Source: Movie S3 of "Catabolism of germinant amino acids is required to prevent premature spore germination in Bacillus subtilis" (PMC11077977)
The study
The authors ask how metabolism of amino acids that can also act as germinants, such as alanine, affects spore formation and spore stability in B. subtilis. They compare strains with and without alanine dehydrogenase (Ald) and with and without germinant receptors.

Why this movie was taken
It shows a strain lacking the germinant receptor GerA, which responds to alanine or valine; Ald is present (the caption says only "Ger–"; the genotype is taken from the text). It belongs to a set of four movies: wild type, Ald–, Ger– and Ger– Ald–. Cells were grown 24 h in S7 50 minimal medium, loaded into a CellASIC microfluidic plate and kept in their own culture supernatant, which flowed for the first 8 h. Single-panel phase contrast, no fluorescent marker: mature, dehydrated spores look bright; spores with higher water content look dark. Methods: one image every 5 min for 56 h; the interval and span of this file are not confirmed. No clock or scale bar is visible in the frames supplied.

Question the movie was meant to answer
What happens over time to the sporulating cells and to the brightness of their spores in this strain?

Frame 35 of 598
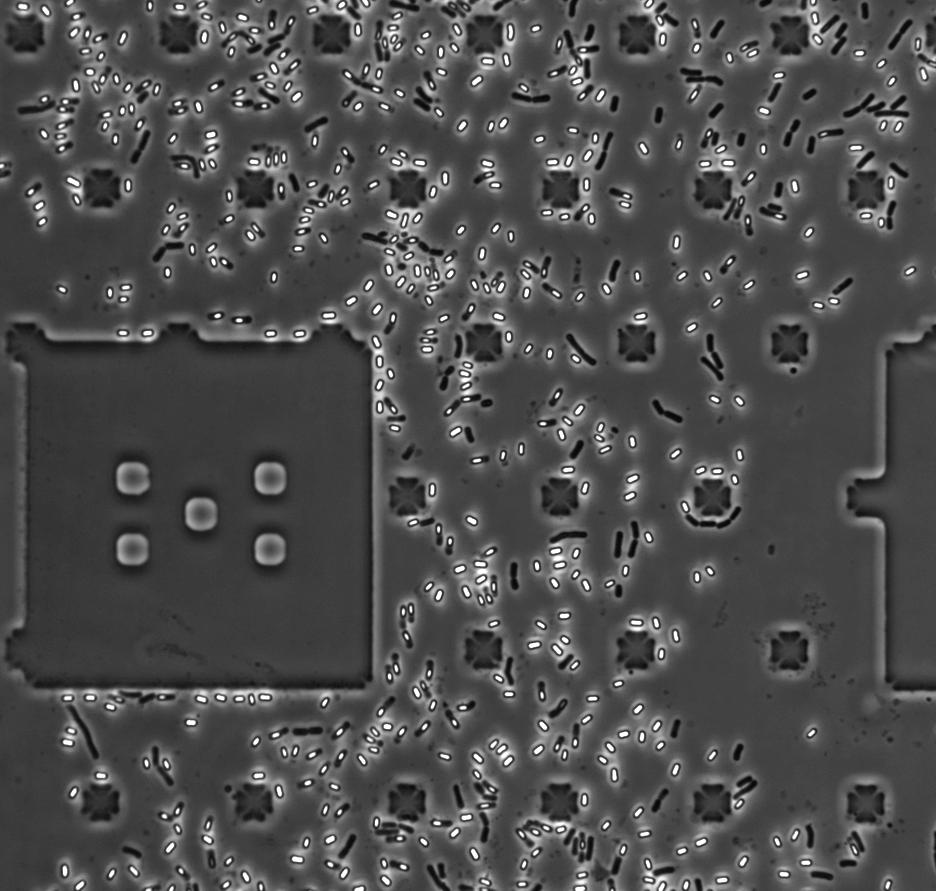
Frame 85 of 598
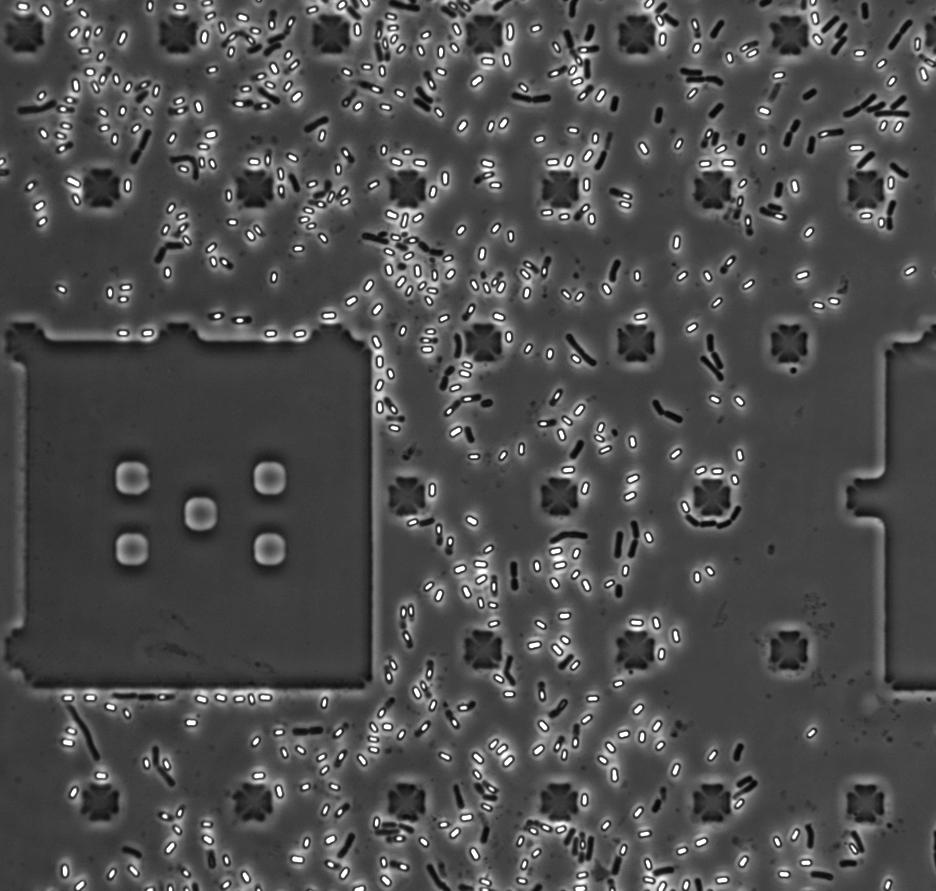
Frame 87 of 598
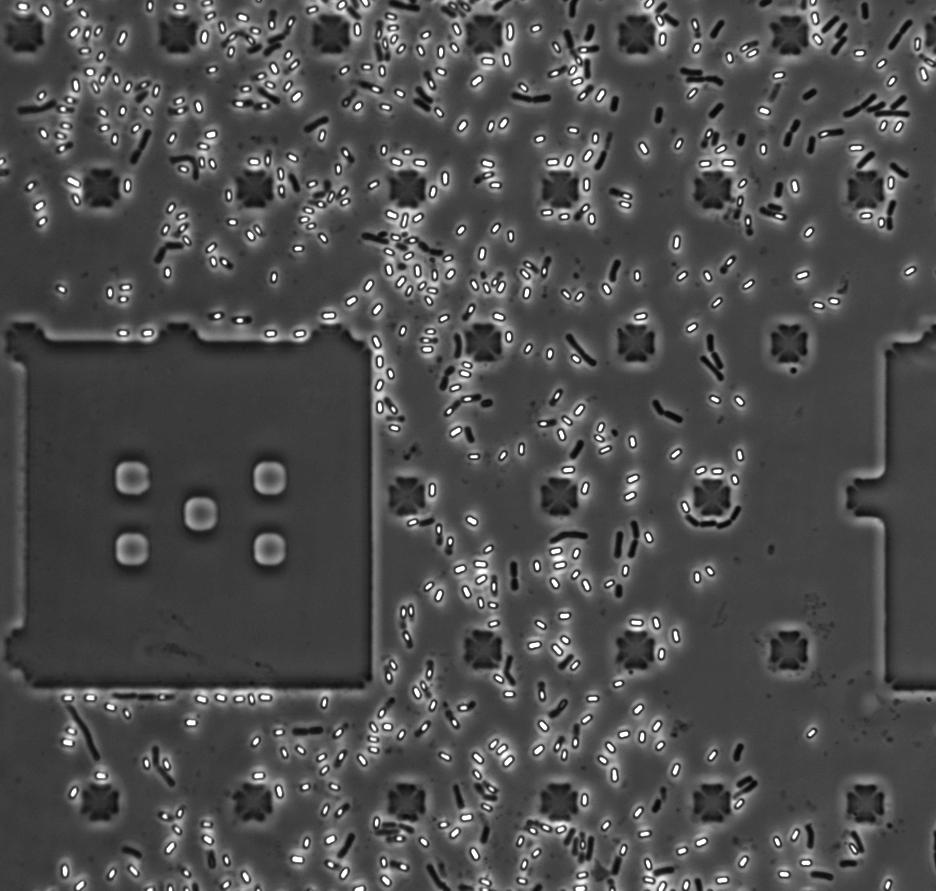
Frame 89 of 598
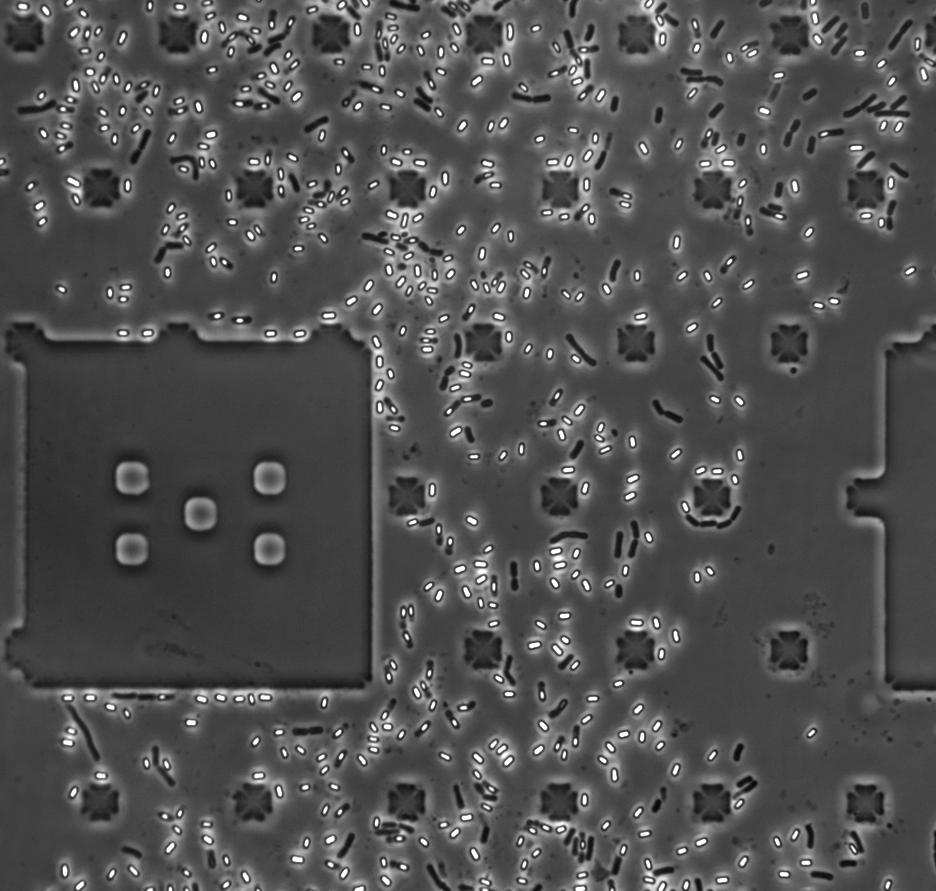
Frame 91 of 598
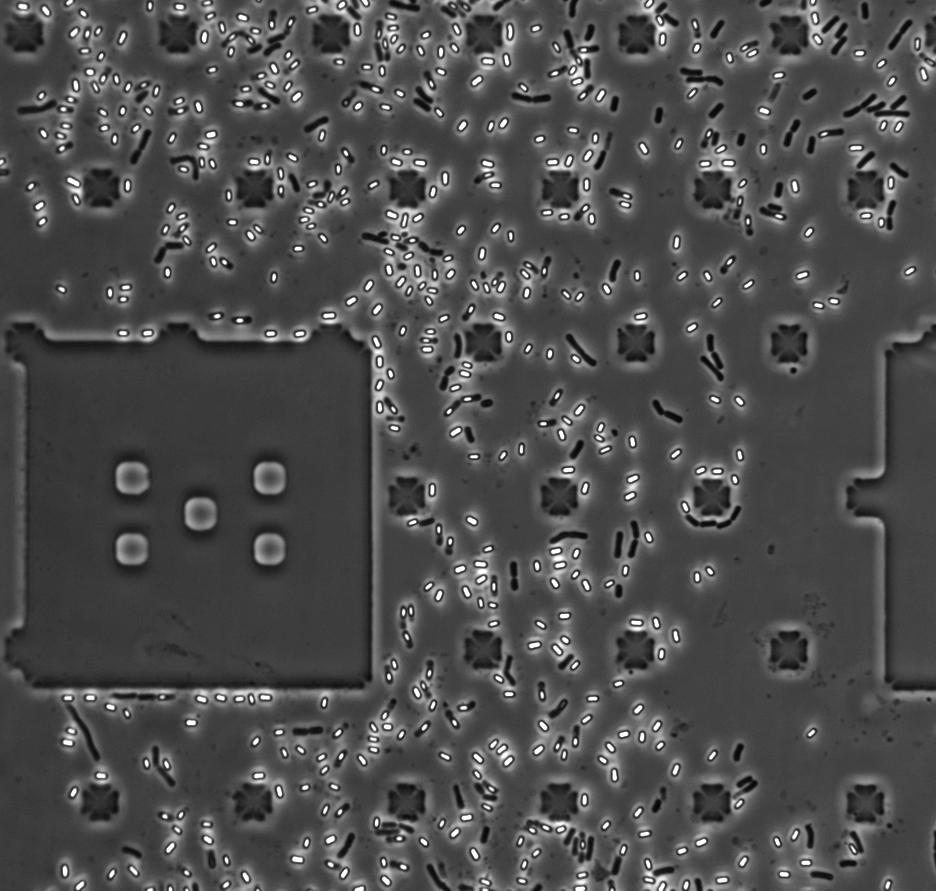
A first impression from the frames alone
One short, stubby dark cell founds a growing clone in the population's own spent medium while its neighbours arrest. Seen: a dark cell little longer than a spore stays the same length at first, then elongates, divides near frames 85-87 and keeps dividing, leaving six living descendants. A dense rod a cell's length away does not grow. Inference: the founder may be a vegetative survivor that resumed growth after a lag, a spore that germinated before filming by a GerA-independent route, or a slow-growing non-sporulating cell. Other work describes very slow oligotrophic growth of short B. subtilis cells, though this clone begins faster than that. The background does not predict a single winner in a shared medium.

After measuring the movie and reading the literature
One stubby cell regrows among finished spores
In a chamber full of dormant spores and non-growing cells, one short dark cell waits for about two hours and then slowly grows and divides into seven cells, of which six are left at the end, while its neighbours do nothing.

Three things cannot be tested here: where the founder came from, what it ate and whether it carries a heritable change. It is already dark at frame 1, and there is no marker.

What is seen is one lineage in one field. Among bright spores and still rods, a short dark cell keeps its length for about 25 frames (11.6 to 11.8 px), reaches 24.4 px by frame 73 and has divided by about frame 85; the rod beside it stays at 19-21 px. The focus blip at frames 89-90 comes later. The family runs 1, 2, 4, loses one cell that fades near frames 349-361, and ends as six.

It is the only dividing clone found among 153 tracked dark objects, but not the only cell that lengthened: a second short cell grew slowly without visible division. Nor is early growth special to this strain. Dark rods also elongate and divide in wild type and Ger- Ald-. The Ald- movie is not clear because germinating spores darken too.

Late growth is more distinctive. From frame 301 to 587 the clone takes the two largest dark-area gains in its movie (+223 and +207 px). None of the six top sites in wild type or in Ger- Ald- is a clone growing in place; the leading Ger- Ald- sites are cells that moved in. This is a six-site check of one field per strain, and an earlier late scan failed because it missed the clone.

The simplest reading is a cell that had not completed sporulation and resumed slow growth on leftovers. Doubling was about 3.8 h during nominal flow and about 6.6-9.5 h in its daughters afterwards, if frames are 5 min apart. Falling supply fits the slowing but not the long persistence; nutrients were not measured. A germinated spore remains possible on size, though GerA- spores are reported to stay bright.

The nearest paper opened describes dwarf cells from aborted sporulation in the same medium, which regrow as rods in fresh medium. What is left as new is regrowth in spent medium to the end of the film. The oligotrophic state is far slower. Figures 2 and 3, Fig. S3, the legends and the passages read report spore brightness, not regrowth.

This is a real but single example of a familiar behaviour, so interest is low.

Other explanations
(1) Spore germinated before filming without GerA, then outgrown: about 15%. For: founder size 11.4 x 6.6 px at frame 5 lies within objects darkened in place in S2 (median 11.8 x 6.2, n=41) and near S1 (13.0 x 6.6, n=11), though that automatic set was not checked by eye. Against: GerA- spores are reported to stay bright; no bright-to-dark change or coat is seen for this cell.
(2) Slow vegetative cell that had just divided and paused on handling: about 8%. For: handling fits the lag. Against: no sign of growth in frames 1-25.
(3) Heritable change: under 5%. For: only this clone is seen growing late. Against: no genotype, one lineage, one member fades.
(4) Oligotrophic growth state: under 3%. For: short cell, leftovers. Against: published doubling is about 4 days, here about 4-10 h.
(5) Artefact: under 2%. Against: continuous lineage, constant neighbour, blip after division.

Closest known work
PMC5104909 (opened, passages; nearest): in S7 50 medium B. subtilis aborts sporulation to give small round dwarf cells; 47 of 49 extended into rods in fresh medium. Same: medium, short founder, return to rods. Left as new: regrowth in spent medium, with a lag, continuing to the end of a long film. The dwarf origin itself is not shown here. The paper also cites Narula et al. 2012 for aborted sporulation followed by regrowth (not opened).
PMC6385201 (opened, passages): starved cells grow on lysed siblings, doubling in about 4 days. Same: short cells, leftovers. Differs: far slower.
PMC11488536 (opened, passages): sporulating cells release glycerol that feeds and delays non-sporulating cells. Same: possible food source. Differs: no lone founder in passages read.
PMC3084206 (abstract only): growth pauses and spo0A transcription.

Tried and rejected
A check elongation scan: missed the founder and visible growth in S4, so its zeros were discarded. A check: finds the founder but undercounts S4 and mixes germinating spores in S2, so no frequency comparison between strains. A check late elongation scan: missed the clone itself because its cells touch, so its near-zero counts were discarded; replaced by a check, which does find the clone. A check inspects only six sites per movie, pools dark gain over 41 px boxes, can be masked by lysis nearby, and cannot tell where arriving S4 cells grew. My earlier statement that growth in the other movies levels off after flow rested on unaligned box areas, some of them block or pillar edges; it now rests only on a check for S1 and S4. The right-hand cell near frames 530-560 is a clone member, not a second founder. Blip at 89-90 rejected as cause of the division; not shown to mark flow stop.

